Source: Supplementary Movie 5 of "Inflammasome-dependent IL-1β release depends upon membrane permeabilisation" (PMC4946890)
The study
The authors study how the inflammatory protein IL-1β, which does not use the usual ER-Golgi route, leaves mouse macrophages. They prime cells with bacterial LPS, activate the NLRP3 inflammasome with a second stimulus such as ATP, and test the plant polyphenol punicalagin (PUN) in this process.

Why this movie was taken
It is one of a pair (Movies 4 and 5) filming ATP-stimulated cells without or with punicalagin; the labels show this is the punicalagin one. The cells are immortalised mouse bone marrow-derived macrophages expressing pro-IL-1β fused to the fluorescent protein Venus. The single grey channel is Venus fluorescence and shows where the tagged protein is. The figure legend indicates LPS priming (1 µg/ml, 4 h), 5 mM ATP and 25 µM punicalagin. The label reads PUN at the start and PUN + ATP at the end. The printed clock runs from 00:00 to 30:00, taken as min:s, about 30 s per frame over 61 frames. The first and last frames show no scale bar.

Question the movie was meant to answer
With punicalagin present, do the Venus signal and the outline of the cells change after ATP is added, and if so when and where?

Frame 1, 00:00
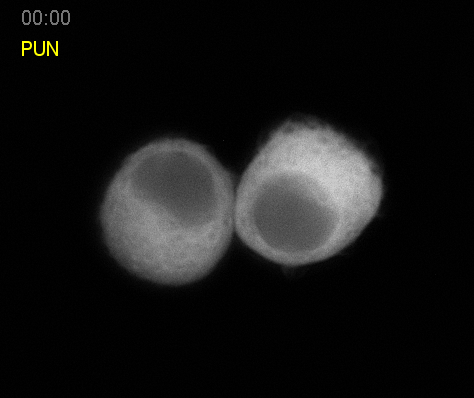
These two touching macrophages hold their IL-1β precursor in the cytosol, before ATP has been added and with punicalagin already present. Pro-IL-1β lacks a signal peptide, so it is made on free ribosomes and never enters the ER-Golgi route. Accordingly, pro-IL-1β-Venus fills the cytoplasm almost evenly, with no bright puncta to suggest a vesicular store, and it is much weaker in the large, off-centre nuclei. The faint nuclear signal could be a little fusion protein inside or out-of-focus cytoplasmic light.

From other work, extracellular ATP opens P2X7 channels, potassium leaves the cell, and NLRP3 assembles with ASC to activate caspase-1. Caspase-1 cleaves pro-IL-1β and also gasdermin D, whose fragments form plasma-membrane pores; cytosolic protein can then escape, often as the cell swells and lyses. Punicalagin is thought to oppose membrane permeabilisation, so the test is whether the cells keep their Venus after ATP.

For now the plasma membranes appear to retain the protein: both cells are sharply bounded and the medium is dark. The brighter cell has a thin, uneven fringe with small dim patches, probably ruffles or vacuoles, while its neighbour is smoothly rounded. Venus alone cannot distinguish precursor from cleaved cytokine.

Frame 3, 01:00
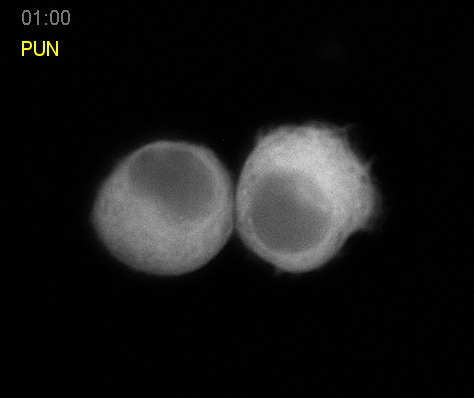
Even before ATP, the brighter macrophage is actively reshaping its edge, so its cortex is alive and dynamic in punicalagin. Within a minute, thin Venus-filled spikes and folds have appeared along the side away from its neighbour. A broad lobe there now ends in a notch, while the small tag of membrane near the nucleus has shifted and shrunk. This turnover within tens of seconds fits actin-driven ruffling, common in LPS-primed macrophages, and strengthens the earlier reading of the fringe as ruffles. Actin is not labelled, so that remains an inference, and the small dim patches could still be vacuoles or gaps between folds.

The neighbour stays smooth but becomes slightly broader and flatter, probably through a mild cortical shift.

Neither cell visibly loses cytosolic pro-IL-1β-Venus, and the nuclei remain dim. This matters as a baseline: ruffling or modest shape change after ATP cannot by itself be read as an inflammasome response, whereas sustained Venus loss or swelling could be.

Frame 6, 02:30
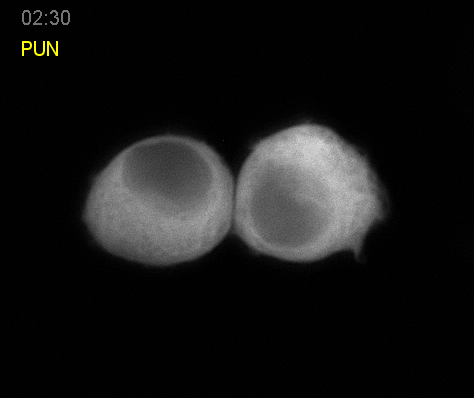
The brighter macrophage is redistributing its protrusive activity, still before ATP. Its spikes and folds on the upper side withdraw over about a minute, leaving a smoother edge, and the small tag beside the nucleus is gone. Meanwhile the lobe facing away from the neighbour pushes outward, and by 02:00 its corner has drawn out into a hooked, Venus-filled point that persists. Local actin assembly in the lobe with retraction elsewhere would explain this, though a tethered retraction fibre could also make the hook.

The neighbour is moving too: it widens away from the contact and flattens, its outer edge grows slightly pointed and fringed, and its nucleus looks rounder and darker. The nucleus has probably turned or shifted relative to the focal plane, which favours overlying cytoplasm as one source of the faint nuclear signal.

Both cells keep their cytosolic pro-IL-1β-Venus, with no swelling or leakage, so this remains baseline motility in punicalagin.

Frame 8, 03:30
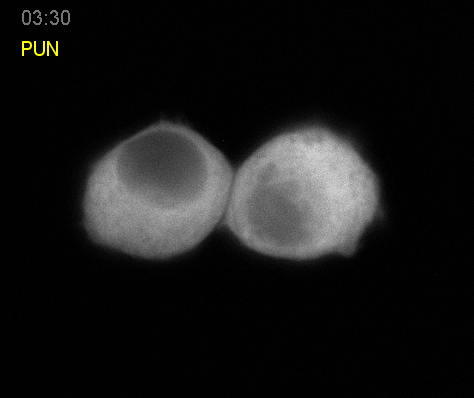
The dimmer macrophage now joins in the protrusive activity, still before ATP. Its nucleus rides up against the nearby edge, that edge rises into a low peak, and one short Venus-filled spike at 03:00 becomes a small tuft by 03:30. Local actin protrusion or cortical tension could lift the edge and carry the nucleus with it. The contact tilts as both cells change shape, but they stay attached.

In the brighter cell the hooked point draws back within a minute to a blunt stub, and the outer fringe withdraws too. The hook was therefore short-lived, whether a ruffle or a fibre being reeled in. Its nuclear shadow shrinks and leaves a small dim patch beside it, probably because cytoplasm now overlies part of the nucleus or the focal plane has shifted slightly; a vacuole is also possible.

Both cells still retain cytosolic pro-IL-1β-Venus, without clear swelling.

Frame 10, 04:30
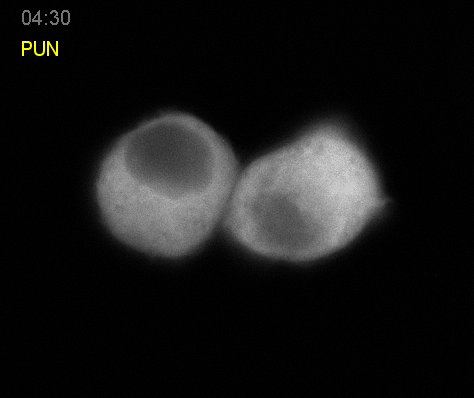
Still before ATP, the dimmer macrophage draws in its outer edge and rounds up, probably through cortical actomyosin tension with some loss of adhesion there. Its far side retracts toward the contact while its top rises, so it becomes narrower and taller; that trade-off suggests redistributed volume rather than swelling. The tuft over the nucleus is gone within 30 s, and by 04:30 a smooth dome with a thicker band of cytoplasm covers the nucleus.

The brighter cell resorbs its blunt stub completely by 04:00 and extends a new pointed, Venus-filled protrusion from the outer fringe higher on the same side. Its edge facing up and toward the neighbour flattens as a shoulder bulges beyond it, with a hazy margin that is probably a ruffle above the focal plane. The dim patch beside the nucleus fades, which slightly favours shifting cytoplasm over a stable vacuole.

The cells stay attached, and neither visibly loses cytosolic pro-IL-1β-Venus, so even this larger rounding belongs to the baseline.

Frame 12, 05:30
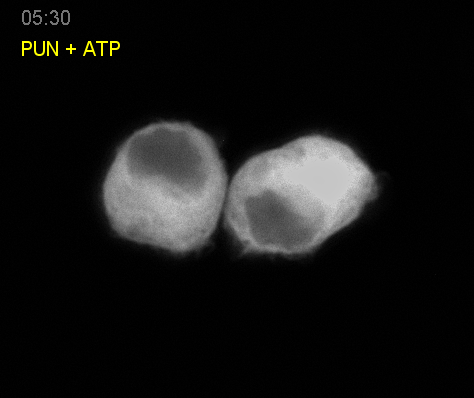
Within about 30 s of the ATP label appearing, both macrophages seem to contract and concentrate their cytosol. They barely change at 05:00, but by 05:30 both outlines are smaller, their nuclei look angular, and pro-IL-1β-Venus is brighter, clipping the detector in the thickest part of the brighter cell. One explanation is that P2X7 opens and potassium and water leave, perhaps with actomyosin contraction. However, every edge and nuclear border sharpens at once, so a focal shift when ATP was added may account for much of the apparent shrinkage and brightening.

Short spikes and frills now show on the lower margins of both cells, and the brighter cell's pointed protrusion becomes a blunt, faintly ruffled end. These could be retraction fibres, new ruffles, or folds only now in focus.

Neither cell swells or visibly loses Venus, and the nuclei still stand out from the cytoplasm. This is probably too early for caspase-1-dependent permeabilisation, so retention cannot yet be credited to punicalagin.

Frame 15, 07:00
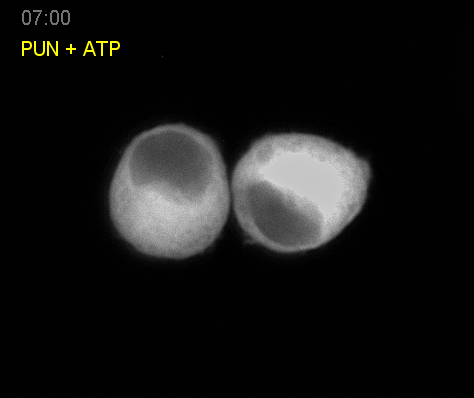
About two minutes after the ATP label appears, both macrophages round up and smooth their surfaces, probably as cortical tension rises and adhesions loosen. By 06:30 most lower frills are gone, the dimmer cell's slanted base has become a curve, and the brighter cell has lost its upper concavity and drawn its outer point into a blunt corner. One small spike persists near the contact and may be a retraction fibre. A narrow dark gap now separates the cells.

The angular nuclei become smooth, and the dimmer cell's nucleus looks larger. Slight water uptake could contribute, since P2X7 also admits sodium and calcium, but the outlines barely enlarge, so there is no clear swelling. The shrinkage seen at 05:30 does not continue.

Pro-IL-1β-Venus stays in the cytosol of both cells. Its clipped region in the brighter cell shifts toward the nucleus, probably as thick cytoplasm rearranges, and a rounded dim patch sharpens near the upper margin, perhaps a vacuole. Clipping could hide a modest loss there.

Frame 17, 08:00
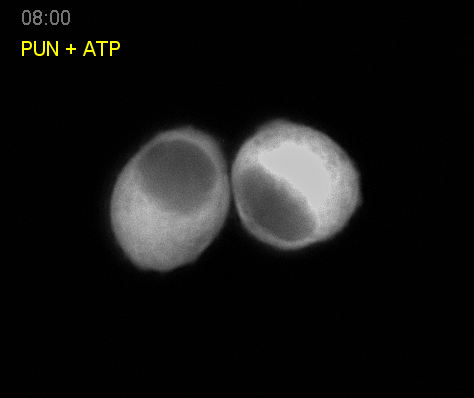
About three minutes after ATP, the two macrophages diverge in shape without clearly changing volume, probably because each redistributes its cortical tension. The brighter cell keeps rounding: its outer corner withdraws while its top rises, and the spike near the contact is gone by 07:30. The dimmer cell reverses its rounding and elongates, pushing a blunt, slightly uneven end down and away from the contact. Its nucleus becomes rounder and settles deeper beneath a thicker cap of cytoplasm, as if cytoplasm and nucleus were shifting together. Narrowing accompanies the lengthening in both cells, which argues against marked swelling.

The dimmer cell's cytosolic pro-IL-1β-Venus looks slightly weaker, and the brighter cell's clipped region shrinks. Thinning, a focal shift or bleaching could explain this as well as slight leakage; the crisp edges and dark nuclei show no wholesale escape. The rounded patch near the brighter cell's upper margin fades, making a stable vacuole less certain.

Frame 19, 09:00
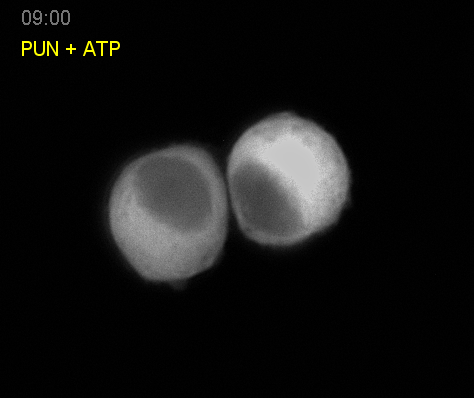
About four minutes after ATP, both macrophages are still remodelling their shape rather than swelling, probably by shifting cortical tension and adhesion. The brighter cell draws in its outer side while its top rises, becoming almost round, and its nucleus swings toward a steeper angle, as if the cell's contents were turning with the cortex. The dimmer cell slides away from its raised neighbour: its top and nucleus sink, and its base moves down less, so the elongation seen at 08:00 partly reverses.

A small, dim nub appears at that base by 08:30 and is larger by 09:00. It could be a thin ruffle or an early bleb, but is too small to signal lysis.

The brighter cell's clipped region shrinks further, and the nuclear borders soften slightly. Cytoplasmic spreading, a focal shift or bleaching could explain this, and slight leakage cannot be excluded. Both cytosols nevertheless stay filled with pro-IL-1β-Venus and sharply darker nuclei persist, so there is no bulk release.

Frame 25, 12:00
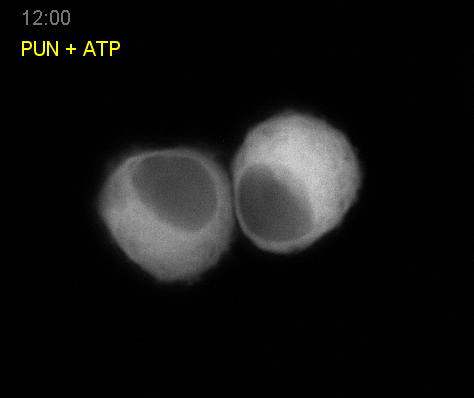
About seven minutes after ATP, both macrophages have broadened modestly and their cytosol is dimmer, probably from flattening or mild water uptake. Each outline is roughly a tenth larger in area than at 09:00, and the nuclear profiles have widened too. Nuclear widening fits osmotic swelling through P2X7-driven ion entry, but spreading or a focal shift would look similar in a single plane.

The brighter cell's clipped region briefly grows at 09:30, then shrinks and is gone by 11:00. That rebound argues against steady loss as the only cause of the earlier shrinkage. Dilution, thinning and bleaching could explain the later dimming, and slow leakage remains possible. Pro-IL-1β-Venus still fills both cytosols and the nuclei stay sharply dark, so there is no bulk release.

The dimmer cell's basal nub withdraws by 10:30, favouring a transient ruffle or bleb over the start of lysis. That cell then extends a blunt point away from its neighbour, so its cortex remains active.

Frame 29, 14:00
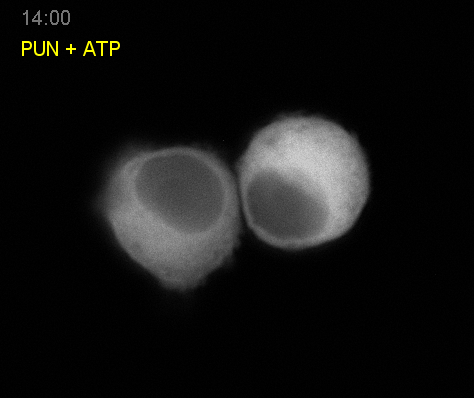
About nine minutes after ATP, both macrophages are still remodelling without abrupt emptying, but they now diverge in size. The brighter cell rounds up: its flattened side below the nucleus, away from the contact, fills out as its height falls, leaving it almost circular with about 1% change in area. Its nucleus swings steadily toward a flatter angle, reversing the steeper turn seen at 09:00, so cortical flow or cell rolling probably carries it. Its earlier broadening has stopped, which argues against runaway osmotic swelling in this cell.

The dimmer cell keeps broadening, by about 7% since 12:00, while its cytosol dims slightly; continued slow water entry or flattening would do both. It draws its base into a point by 13:30, with small frills nearby, and its nucleus becomes rounder and slightly larger. A dim, blurred halo thickens along its outer and upper side, with a fainter wisp below the point. These are probably thin ruffles or blebs outside the focal plane; a local leak is less likely, because the surrounding medium stays dark.

Pro-IL-1β-Venus still fills both cytosols and is weaker over the nuclei. A dim patch returns near the brighter cell's upper margin, perhaps a vacuole or surface fold.

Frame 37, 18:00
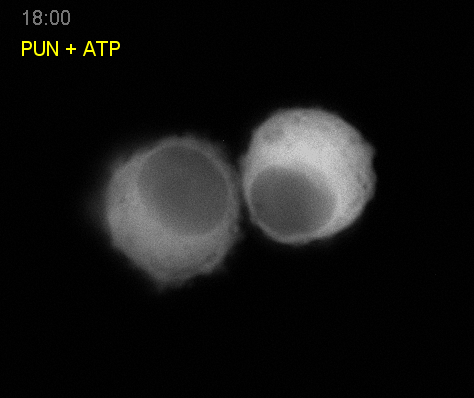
About 13 minutes after ATP, both macrophages keep a filled cytosol while their surfaces roughen, probably through renewed actin ruffling or small folds of slack membrane. In the brighter cell, short bumps multiply along the side away from its neighbour from about 15:30, and its nucleus keeps swinging toward a flatter angle. The dim patch near its upper margin persists and enlarges, now favouring a vacuole over a passing fold.

Pro-IL-1β-Venus seems to brighten above that nucleus by 17:30, but this does not show retention: the image grows grainier as its brightest part stays level, so the display is probably being rescaled to the brightest cytosol. Allowing for that, both cells lose roughly a tenth of their Venus signal over these four minutes. Bleaching, quenching or slow leakage could each cause a gradual loss shared by both cells.

The dimmer cell raises its top and rounds out, while its basal point shifts away from the neighbour and frills form beside it. Its outer halo draws into a blurred point by about 16:00, then fades, as expected of an out-of-focus ruffle. Its outline grows by about 6% and its nuclear profile by more, so mild swelling or flattening continues, without abrupt release.

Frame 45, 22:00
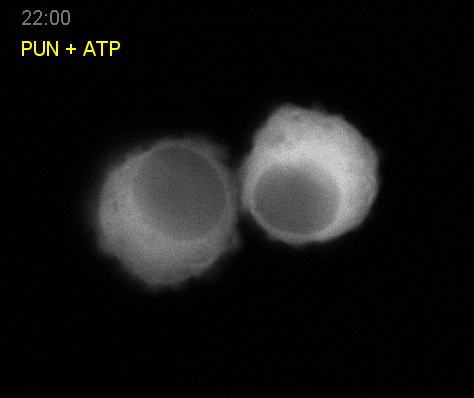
About 17 minutes after ATP, the dimmer macrophage is still broadening slowly, by about 5% since 18:00, and its brighter neighbour gains about 4% while reshaping its cortex; neither shows abrupt emptying. The dimmer cell spreads away from the contact and its basal point blunts, but its nuclear profile no longer clearly grows. Spreading without nuclear growth fits flattening a little better than water entry. Frills persist on its lower side, and a hazy fold shows beside the contact, probably ruffles partly out of focus.

In the brighter cell, bumps on the outer side subside and, between 20:30 and 21:30, the top is drawn into a blunt peak, probably by local protrusion or uneven cortical tension. The nucleus rounds up, with a thicker cytoplasmic rim beneath it. The dim patch persists until 21:00, then becomes diffuse as that margin reshapes, leaving its identity as a vacuole uncertain.

Both cytosols look filled and the nuclei distinctly darker. Allowing for the rescaled display, Venus falls by perhaps 5-10% in both cells over these four minutes, so the cells are dimming slowly through bleaching, quenching or slow leakage. The slow swelling is the clearer clue: ATP-only cells in the companion movie had broadened by about 40% and blebbed all round within about five minutes of ATP.

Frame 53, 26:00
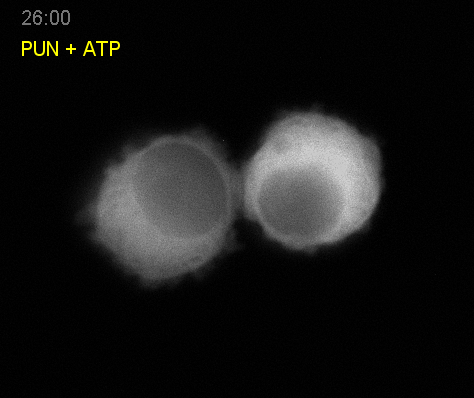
About 21 minutes after ATP, both macrophages keep Venus-filled cytosol while surface folds turn over, so their membranes still show no sign of abrupt rupture. The brighter cell holds its blunt peak until 24:30, then resorbs it into a smooth dome by 26:00, as a dim flap appears on its upper outer shoulder. Local cortical relaxation with new ruffling would explain this. The softer nuclear border probably reflects overlying cytoplasm or focus. The dim patch noted as diffuse at 22:00 is distinct again in the same place, which restores the case for a vacuole.

The cytoplasm above that nucleus looks as bright as before, but only because the display follows the brightest cytosol; judged from the coarsening grain, both cells lose about another tenth of their pro-IL-1β-Venus signal over these four minutes. Bleaching is a simple cause, and slow leakage remains possible.

The dimmer cell grows more frilled and extends a blurred point from its outer side by 25:30, probably a ruffle out of focus. Its nucleus and outline no longer grow, which weakens the idea of continuing swelling. Faint Venus haze now bridges the contact, more likely overlapping folds than leaked protein, since the medium beyond stays dark.

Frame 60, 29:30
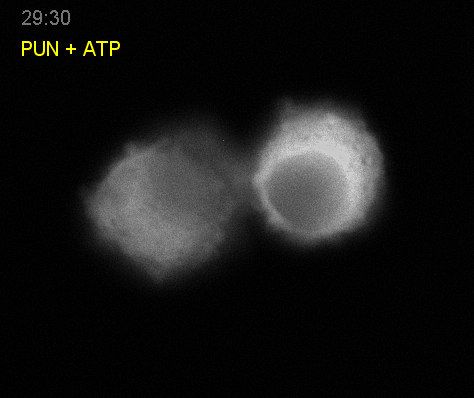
For about 24 minutes after ATP, both macrophages keep their pro-IL-1β-Venus and show only small surface changes: until 28:30 the frills shift slightly, the outer shoulder flap on the brighter cell is reabsorbed, and neither cell enlarges. The dim patch persists in place, still favouring a vacuole.

By 29:00 the dimmer cell suddenly dims, its nucleus fades into the cytoplasm and its outline blurs. Abrupt permeabilisation could dim a cell this way, but the brighter neighbour changes in the same step: its nuclear border sharpens, small dim spots appear in its outer cytoplasm and the dim patch disappears. A focal shift, perhaps with slight lifting or rolling of the cells, explains both better, with the dimmer cell now cut largely above or below its nucleus.

The haze around both is probably out-of-focus cytosol, since the medium beyond stays dark. Substantial Venus remains in both, so bulk release is still not seen, though slow leakage from the dimmer cell cannot be judged from here.

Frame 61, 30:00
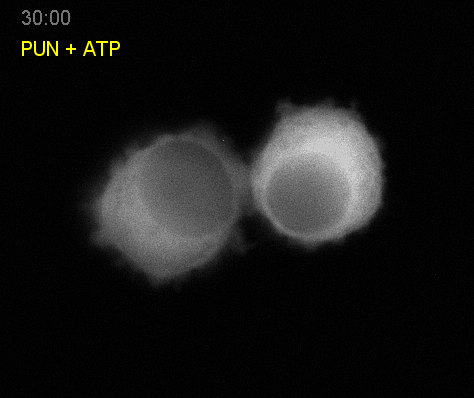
About 25 minutes after ATP, both macrophages still hold Venus in the cytosol behind a continuous boundary. The dimmer cell's sudden fading was not permeabilisation: within 30 s its large, round nucleus is again clearly darker than the surrounding cytoplasm and its frilled edge is back. Escaped protein could not return that way, which supports the focal shift inferred at 29:30. In the brighter cell, the small dim spots vanish in the same step. The upper dim patch does not return, so the vacuole reading remains open. Frills around the dimmer cell and short spikes on its neighbour's top are probably ruffles or folds of intact membrane.

Neither cell lyses or empties, but neither keeps its full signal. The display has been stretched about twofold since 10:30, so pro-IL-1β-Venus has fallen to roughly half in both cells, perhaps faster in the last three minutes. The fall is similar in two neighbours and the nuclei stay darker, which fits bleaching or quenching, though slow leakage could do the same.

Swelling separates the treatments better: compared with 05:30, the dimmer cell ends about a third larger and the brighter one under a tenth larger, both slowly, whereas ATP-only cells in the companion movie grew by about 65% and blebbed early. Delayed, weaker swelling fits membrane stabilisation by punicalagin, reported with another NLRP3 stimulus (PMC6544845), but there are two cells per condition and caspase-1 activity is not shown.

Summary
LPS-primed macrophages make pro-IL-1β without a signal peptide, so it stays in the cytosol. From other work, ATP opens P2X7, potassium leaves, NLRP3 activates caspase-1, and gasdermin D pores or lysis can release the cytokine. Here punicalagin, a membrane-stabilising agent that blocks IL-1β release (PMC6544845), was present throughout.

Before ATP (00:00-04:30), both cells ruffled, rounded and moved their nuclei while pro-IL-1β-Venus filled the cytosol. By 05:30, shortly after the ATP label appeared, both outlines were about 15% smaller and brighter, through contraction, water loss or a focal shift. They rounded by 07:00, with a narrow gap between them, and reshaped until 09:00. By 12:00 both had broadened by 7-10% and dimmed. The dimmer cell kept broadening until about 22:00, to roughly a quarter above its 09:00 outline; the brighter cell gained about a fifth. From about 15:30 their surfaces roughened. The dimmer cell's abrupt fading at 29:00-29:30 reversed at 30:00, so it was a focal shift. Neither cell ruptured or abruptly emptied.

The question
Yes, slowly. After ATP, the outlines tightened by 05:30, rounded by 07:00, broadened from about 10:00 and grew frilled from about 15:30 to 30:00. Venus brightened at first, then declined in both cells. The decline is partly hidden, because after about 11:00 the display seems rescaled to the brightest cytosol; the image grain implies that by 30:00 both cells gave roughly half their 10:30 signal. Bleaching, quenching or slow leakage could explain it. Both cells stayed bounded, with Venus-filled cytosol and darker nuclei.

In the ATP-only companion movie, both cells blebbed around their margins from 06:00-07:00, and their outlines grew by about 40% between 05:30 and 10:30 and by about 65% by 30:00. Over the same times the punicalagin cells changed by 7% and -2%, then by 35% and 8%. That fits punicalagin delaying and weakening ATP-driven swelling. Neither movie shows a cell emptying suddenly, and grain also rises in the ATP-only movie, so apparent brightness cannot compare Venus retention between them. Raw intensities, more cells and proof of caspase-1 activity are needed.

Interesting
1. The dimmer cell's nuclear profile is about a fifth larger at 30:00 than at 09:00, mostly gained by 18:00, while its outline ends about a tenth above the start. Osmotic swelling or flattening could explain this. Confidence is moderate for the larger profile, low for swelling. Z-stacks with a nuclear dye, with and without a P2X7 blocker, would measure volume.

2. Both cells apparently contract within about 30 s of the ATP label, probably too early for caspase-1 pores; the ATP-only cells shrank only about 4% in that step, then began to expand. Potassium and water loss or actomyosin contraction could act upstream of the punicalagin-sensitive step. Confidence is low because focus changed too, although edges were about as sharp at 02:00 around larger outlines. Test with a vehicle addition, focus lock, a membrane dye, and P2X7 or myosin inhibitors.

3. Both surfaces become frilled late, without abrupt emptying. This could be ordinary ruffling or a delayed, weaker version of the early blebbing with ATP alone. Confidence is high for roughening, low for its cause. Actin and membrane markers, a caspase-1 inhibitor and a punicalagin-only control would separate these.

